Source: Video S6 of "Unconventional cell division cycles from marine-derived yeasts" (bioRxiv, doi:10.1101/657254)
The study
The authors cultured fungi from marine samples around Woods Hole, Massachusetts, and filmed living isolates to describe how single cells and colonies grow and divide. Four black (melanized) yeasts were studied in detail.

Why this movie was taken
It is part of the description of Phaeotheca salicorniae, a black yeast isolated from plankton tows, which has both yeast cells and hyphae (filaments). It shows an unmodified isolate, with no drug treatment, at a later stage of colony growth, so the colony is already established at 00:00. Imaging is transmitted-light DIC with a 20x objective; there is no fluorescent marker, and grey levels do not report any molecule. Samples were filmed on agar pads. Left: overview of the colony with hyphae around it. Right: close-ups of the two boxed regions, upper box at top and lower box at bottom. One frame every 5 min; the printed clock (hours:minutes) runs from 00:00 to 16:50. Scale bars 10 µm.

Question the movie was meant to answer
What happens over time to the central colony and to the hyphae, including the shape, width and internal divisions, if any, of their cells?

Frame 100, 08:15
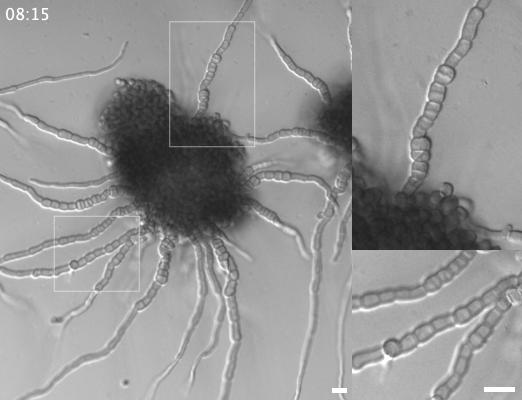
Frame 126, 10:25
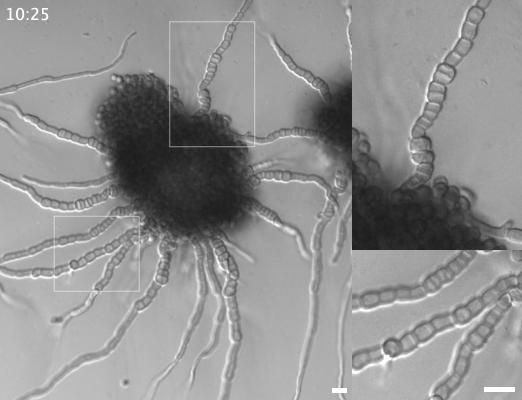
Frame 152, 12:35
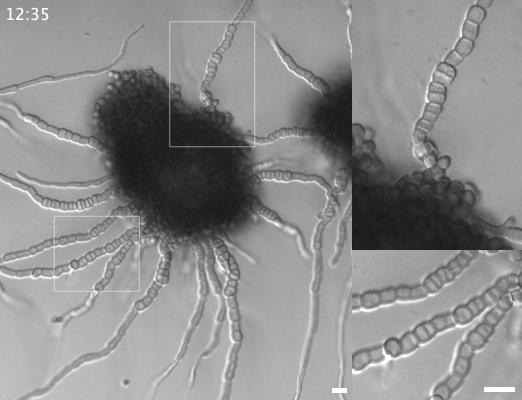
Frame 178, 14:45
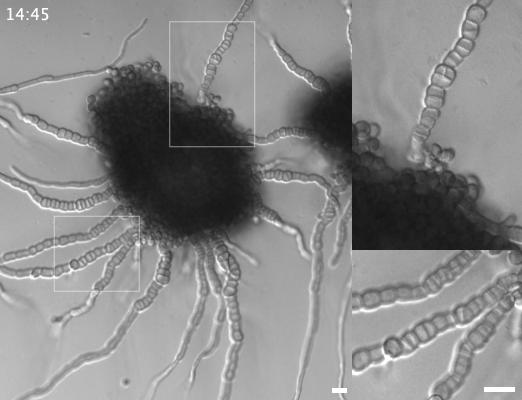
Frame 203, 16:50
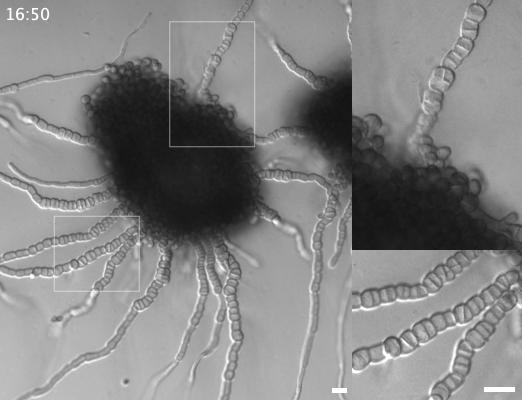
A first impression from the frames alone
A cell within the hypha divides lengthwise as well as across, forming a cross of walls. Seen: a lengthwise line appears by about 12:55 and crosses the existing transverse wall. The cross persists to the end, and the compartment stays in line. By about 16:15 its colony-side neighbour shows curved or oblique lines too. Established: hyphal septa are normally transverse, while meristematic black fungi can divide in several planes. Inference: the division plane rotates once a compartment is about as wide as it is long, as expected from a shape-based rule for placing septa. This turns a filament cell into a packet of cells.

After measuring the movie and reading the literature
A filament cell builds a lengthwise wall
In a growing filament of a black yeast, one swollen cell first divides across and about five hours later one of its two flat daughters divides lengthwise, making a T (not a cross) of walls, a right-angle division inside filaments that the source paper already describes.

Filaments of the black yeast Phaeotheca salicorniae swell and fill with walls in this movie. The first reader saw one wide cell gain a lengthwise wall crossing a transverse one, and proposed that the division plane rotates once a cell is as wide as it is long. There is no wall or nuclear stain, so a wall here means a line in one DIC plane, and mechanism is untested.

The lengthwise line is real. With the cell tracked and turned to the filament axis, a ridge score in the half farther from the colony jumps at frame 153 (12:40) and stays above three standard deviations in 51 of 51 frames. A cruder score showed it only from about frame 163. The transverse wall dates from frames 90-94, about five hours earlier.

It is a T, not a cross. The half nearer the colony is slightly raised at first but at baseline from frame 163, and the new line ends on the transverse wall, which bends there. A wall parallel to the image plane would be missed. The neighbour's oblique lines coincide with loss of focus and stay undecided.

Two further lengthwise lines appear in another filament, although the score used for them failed one of two control discs. None was seen in the filaments of the other movie of this species, which are younger and narrower.

The proposed trigger fails: of five cells with length/width 0.96-1.08, none divided lengthwise. The direction of the idea survives. Lengthwise walls formed at ratios 0.39, 0.57 and 0.81 (3 of 3 below 1), and 14 of 16 transverse or oblique divisions at ratios above 1. These were classed by eye in four filaments of one colony. Against a complete shape rule, two walls were oblique at 1.03 and 1.13, and flat discs at 0.55 and 0.78 showed no division by the end. Strict alternation of planes also fails in two of two narrower cells, which divided transversely twice running. In flat discs the two rules cannot be separated.

The source paper already reports the phenomenon: swollen hyphal cells 'can form multiple, orthogonal septa while inside the hyphae', citing Figure 6B'' and this movie, as a return to yeast-like growth or possibly spore formation; Figures 6B'' and 6C show it. Crossed walls in swollen filament cells are also a taxonomic character in a related fungus. Only this event's timing and the shape ratios are left, so the result is real but ordinary for this organism.

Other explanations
1) Fold or overlying cell: line stops at the internal wall and follows the cell; 0.03.
2) Focus change uncovering an older wall: the visible focus change is near frame 178, onset is 153; 0.04.
3) True cross, with a hidden wall in the proximal daughter: its score is at baseline from frame 163, but a wall parallel to the image plane would be missed; 0.2.
4) Long-axis rule for wall direction: for, 3 of 3 lengthwise below 1 and 14 of 16 others above 1; against as a full account, oblique walls at 1.03 and 1.13, and the proximal sister (0.55) and another disc (0.78) with no visible division by the end. Compatible, not proven; 0.45.
5) Each wall perpendicular to the last: for, the T itself and yeast cells in S5. Against as a rule for all hyphal cells: two narrower cells born of a transverse wall at about frames 90-100 (contrast 0.04 to 0.22) both divided transversely again (2 of 2). It could still hold once a cell is in yeast-like mode; 0.3.
4 and 5 are confounded in discs, since a transverse wall itself makes a flat daughter.

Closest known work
Nearest: source preprint 10.1101/657254 (opened): same movie and phenomenon; leaves only this event's timing and the length/width values as new.
PMC11362667 Arthrocatenales (passages opened): intercalary, muriformly septate chlamydospores in a related black Dothideomycete; still images.
PMC5061356 Bacillicladium (passages opened): intercalary swellings, and uni- to 4-celled bodies single or in chains; other order, no timing.
PMC7912809 Pseudotaeniolina (passages opened): meristematic mycelium converts to multicellular clumps.
PMC8856086 and PMC10914880 reviews (passages opened): meristematic, isodiametric growth; the second cites this study.
PMC6386405 Arabidopsis embryo (passages opened): area minimisation through the cell centroid predicts walls; a plant, not this fungus.

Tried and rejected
A wide-window ridge score locked onto cell texture, and a bright-to-dark step score was noisy. The dark-line score for the two extra lengthwise walls failed one of two control discs. The overview panel is too coarse to classify walls. One cell of the middle lower hypha (ratio 1.75) was measured but left out because its division was not clear. Wall angles were not measured, only classed by eye. My first draft said the lengthwise event had no second case; straightened lower hyphae showed two. Literature searches for the species found no further imaging paper.

